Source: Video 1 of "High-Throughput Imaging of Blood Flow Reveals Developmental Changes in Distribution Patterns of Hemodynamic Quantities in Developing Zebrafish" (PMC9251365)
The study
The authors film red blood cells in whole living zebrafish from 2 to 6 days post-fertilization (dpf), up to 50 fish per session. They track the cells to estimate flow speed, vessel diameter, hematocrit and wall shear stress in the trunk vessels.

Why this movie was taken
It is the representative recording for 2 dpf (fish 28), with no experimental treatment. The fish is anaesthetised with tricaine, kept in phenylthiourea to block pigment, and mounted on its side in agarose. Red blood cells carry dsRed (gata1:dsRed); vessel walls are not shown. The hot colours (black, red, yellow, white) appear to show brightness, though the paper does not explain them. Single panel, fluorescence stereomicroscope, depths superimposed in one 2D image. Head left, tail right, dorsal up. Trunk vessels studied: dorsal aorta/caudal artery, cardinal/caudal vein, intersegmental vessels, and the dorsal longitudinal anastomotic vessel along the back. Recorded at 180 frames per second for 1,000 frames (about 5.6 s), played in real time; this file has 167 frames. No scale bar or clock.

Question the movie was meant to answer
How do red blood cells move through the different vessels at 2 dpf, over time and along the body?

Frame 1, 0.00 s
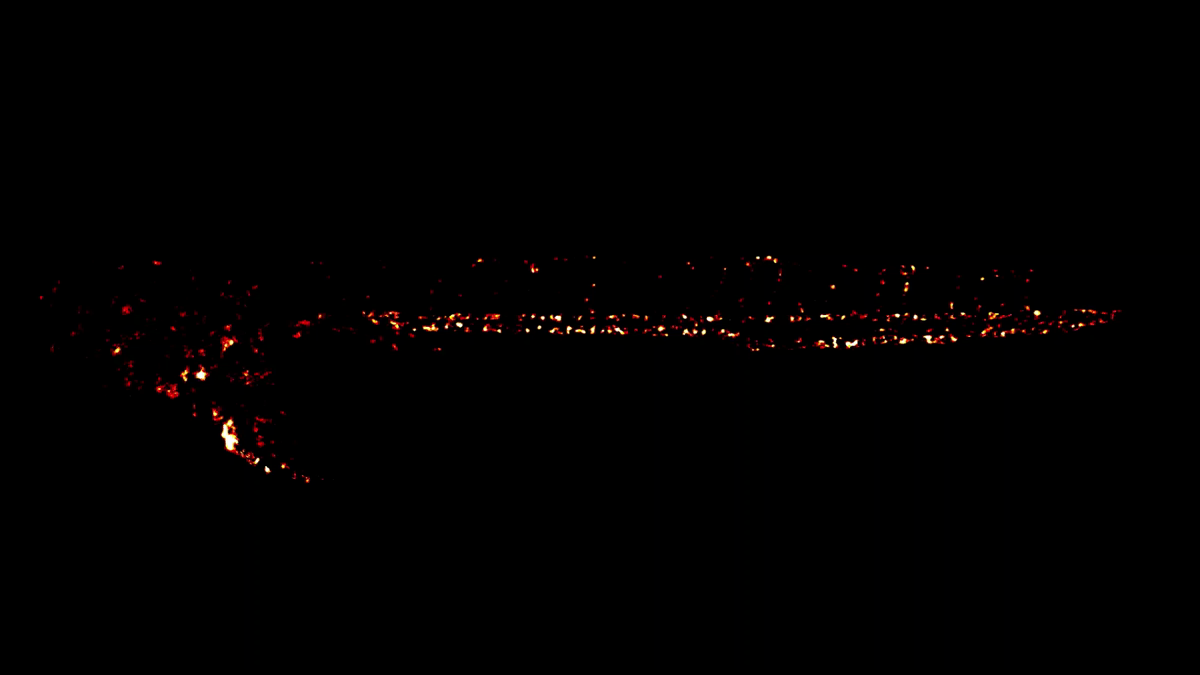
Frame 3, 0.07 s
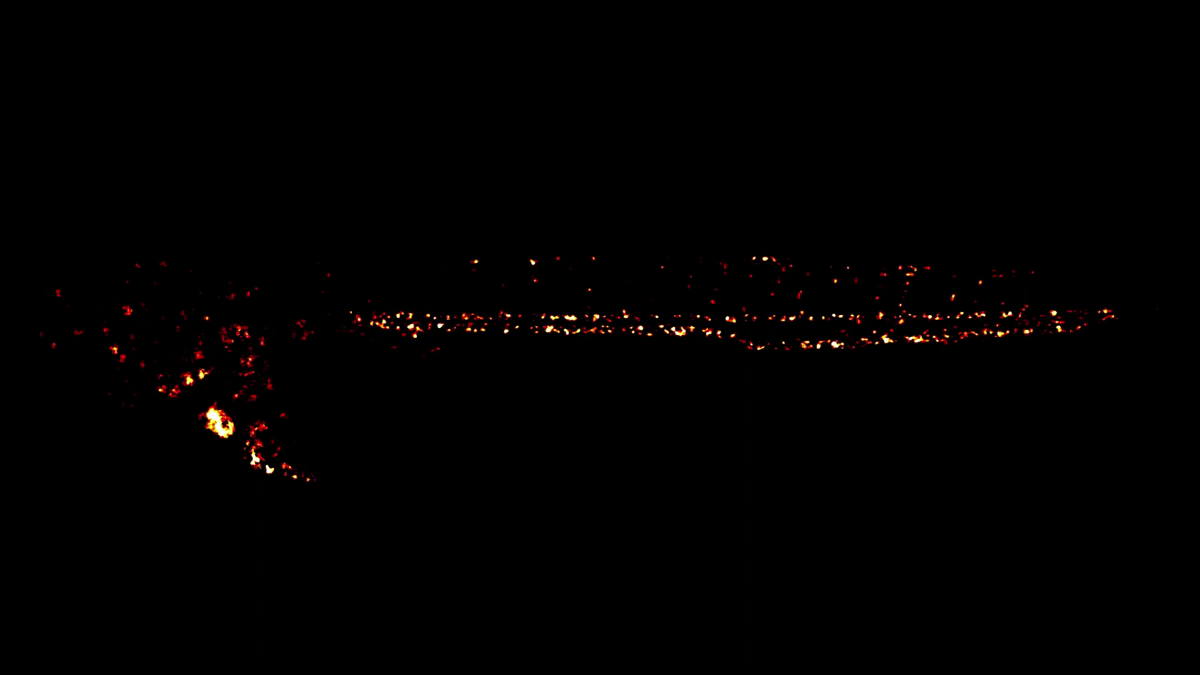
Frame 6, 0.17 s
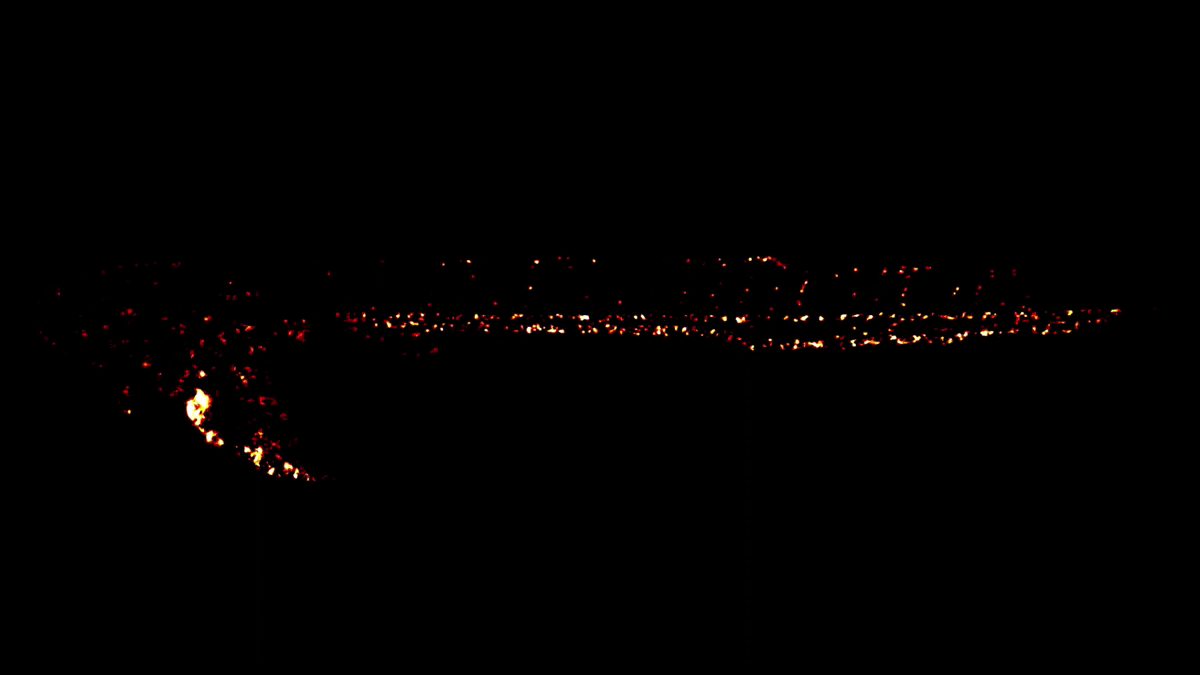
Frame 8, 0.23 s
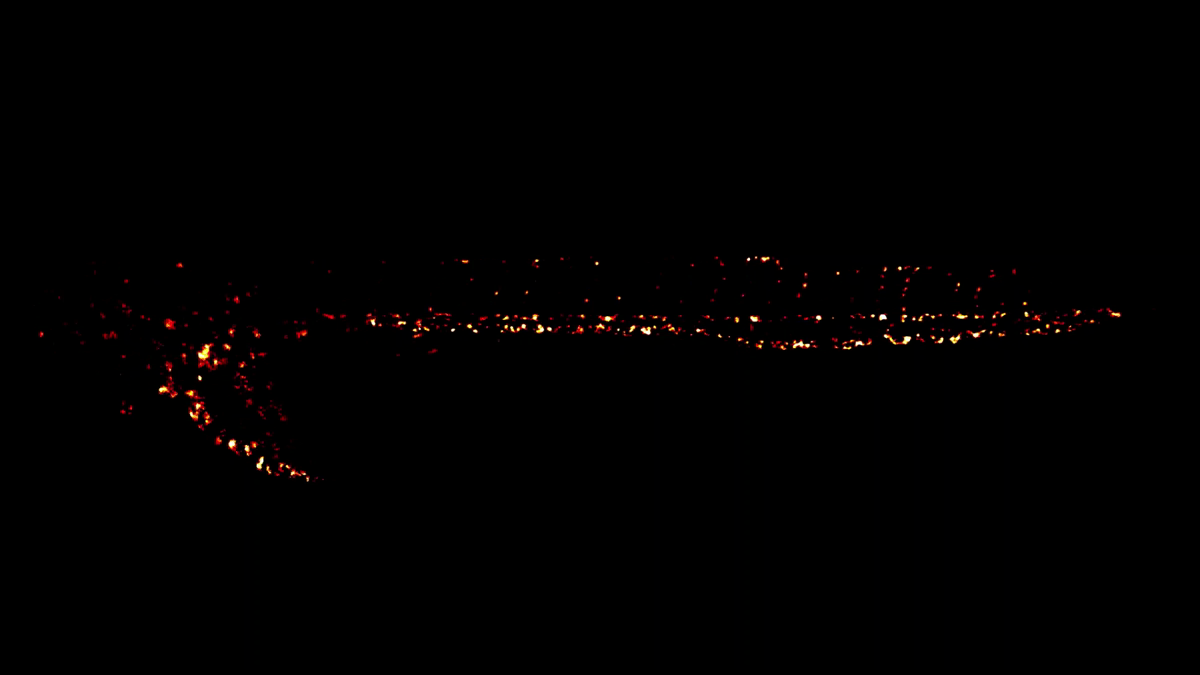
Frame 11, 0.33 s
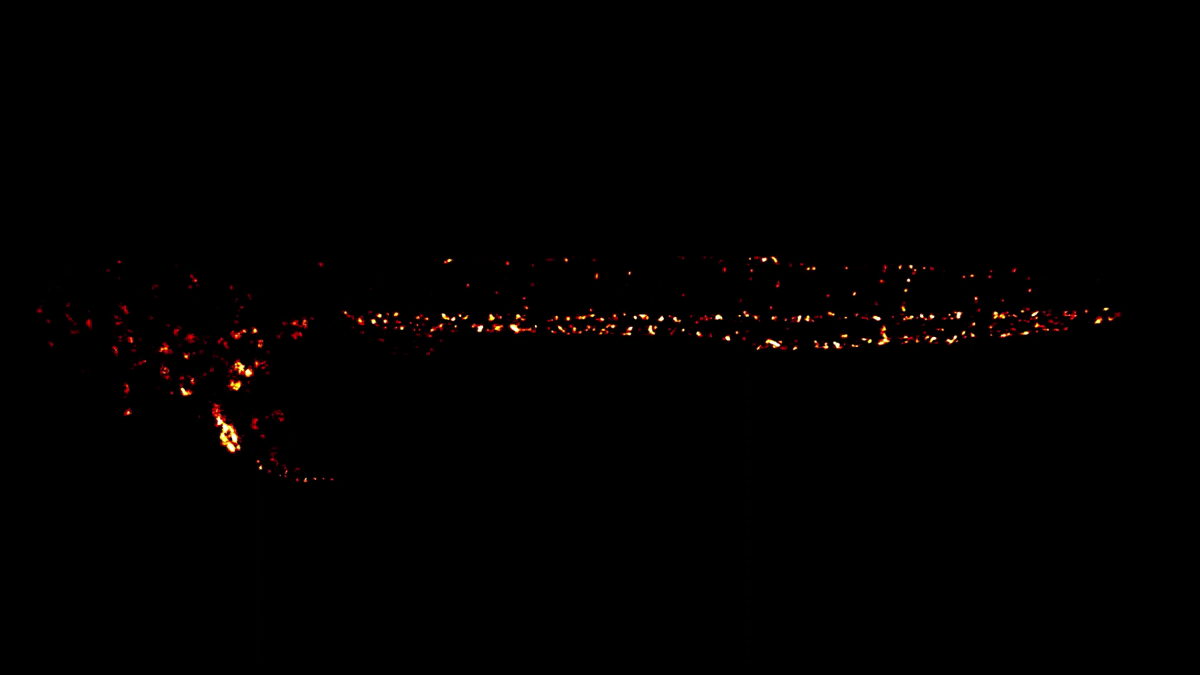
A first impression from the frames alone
A small group of red cells below the cardinal vein, probably early subintestinal circulation, thins during the movie. Red cells outside the aorta-vein pair sit just below the anterior cardinal vein. Two or more are visible in most sampled frames up to about 2.5 s (0.00, 0.13, 0.60, 1.24, 2.04, 2.24 and 2.51 s). From about 2.7 s the group is usually one cell or none, and it is nearly absent in several late frames (4.28, 4.75 and 5.22 s), with a few cells again at 5.55 s. Neither the background nor my notes cover this bed. Established knowledge: the subintestinal plexus grows from the cardinal vein over the dorsal yolk during the second and third days, so its position fits. Inference: red cells are already entering this young bed, and supply is intermittent. Chance arrival of a few cells is the simplest explanation for the thinning; changing flow division at a narrow entrance is possible. Cells in skin or yolk vessels at another depth could also project here.

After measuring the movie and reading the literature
Gut vessels briefly run low on red cells
In one two-day-old zebrafish, a small newly opened vessel bed beside the yolk, probably the start of the gut's blood supply, holds about five red cells at a time and then about one for the last two seconds, most likely because few cells happened to enter.

What could not be tested comes first. This is one fish, one 5.6 s recording and one thinning event; there is no vessel marker, and the artery that would feed the bed is hidden. The cause of the thinning is therefore an inference.

Two days after fertilization, blood is only starting to reach the zebrafish gut. The first reader noticed a few red cells below the front of the cardinal vein and suspected this young circulation. Adding all frames shows a small basket with an upper limb, rungs, a lower limb and an arm running forward. Cells go tailward in the upper limb, down the rungs or end loop, and headward out through the arm (22 tracks). The first leg runs against the cardinal vein. The route matches that published with vessel markers: supra-intestinal artery, branches, subintestinal vein, hepatic portal vein, with first red cells at 53-55 hours.

The thinning is seen. About five cells per frame fall to about one, at every brightness threshold tried (6 of 6), while aorta, vein and intersegmental vessels do not follow. The rear empties, the arm fills and then empties, as a last bright group leaves. Late cells are also dimmer, and with the lowest threshold almost two per frame remain, so the bed thins rather than empties. The two late cells that could be measured, both upstream, move at ordinary speed; in the lower limb and arm late speed is unmeasured.

Why few cells? Crossing takes seconds and few cells are inside, so one gap has a long effect. Evidence is mixed. Random arrivals at a constant rate give such a late fall in only 0.7-4% of simulated recordings, and any such swing in 2-11%, and 13 of 15 intersegmental vessels swing less. But this place was picked because it thinned, six of seven arrival counts do not differ between halves, and 2 of 15 intersegmental vessels swing more. I favour chance at about 0.6; a real change at the entrance is possible.

The near-emptying repeats in 0 of 2 older fish, whose beds are larger. By eye, about 6 of 30 fish at 2 dpf show the bed, against 4 of the first 6 at 3 dpf, with one more faint; dim fish may hide theirs.

The paper draws this basket in grey for fish 28, unlabelled, and excludes the region. Its supplementary Fig S1, also fish 28, shows a trunk cell only. The anatomy and timing are known. What is left is one unexplained, probably ordinary, low count.

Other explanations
1. Real change in red-cell division or a plug at the feeding artery, about 0.3. For: late-fall p 0.007-0.04, aorta density unchanged. Against: one event, picked after the fact; entrance not visible.
2. Flow slows, stops or a branch closes, about 0.07. For: no late track measurable in the ventral limb and arm, so slowing there is not excluded; stalled cells could be hidden if a background was subtracted, which I could not establish. Against: the last bright group leaves by the normal exit; 2 of 2 late tracks upstream move within or above most early speeds; faint late streaks continue in the kymograph.
3. Artefact (bleaching, focus, drift, compression), about 0.03. For: late cells are dimmer, so local focus or depth could contribute to the count at high thresholds. Against: steady control vessels, same fall at the lowest threshold.
4. Skin or yolk vessel superimposed, or extravascular dsRed cells, about 0.05. Against: moving cells on a basket with the published routing.
5. Supply directly from the cardinal vein, about 0.05. Against: dorsal-limb cells move opposite to the vein.

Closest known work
PMC13723401 (opened, passages), the nearest: gata1a:DsRed with fli1a:EGFP shows red cells first entering the anterior plexus between 53 and 55 hpf through the supra-intestinal artery, passing the branches to the subintestinal vein and leaving by the hepatic portal vein; perfusion spreads backward to 72 hpf. Same bed, age and routing. Left over here: one second-scale fall in cell number, not found in the passages read.
PMC4689221 (opened, passages): same flow directions at 3.5 dpf.
PMC4401649 (opened, passages): flow enters the SIV at about 40 hpf; single vessels in a transient unicellular state show unsteady, intermittent flow. Differs: single joining or pruning branches, not a bed-wide fall.
Not opened: PMC7571285, PMC6941945, PMC6750893, on uneven red-cell partitioning at microvessel branches.

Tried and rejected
Global dimming or drift: control vessels flat. A counting-threshold effect: fall present at 6 of 6 thresholds, though steeper at high ones. Whole-bed flow arrest: not supported, but late speed measured only upstream, 2 tracks. Fall in aorta or vein as cause: no matching decline. A supply change shown statistically: not achieved. I withdraw my earlier wording that flow is unchanged late; it is untested in the ventral limb and arm. Speeds are approximate: the file has 167 frames for 1,000 recorded and no scale bar.

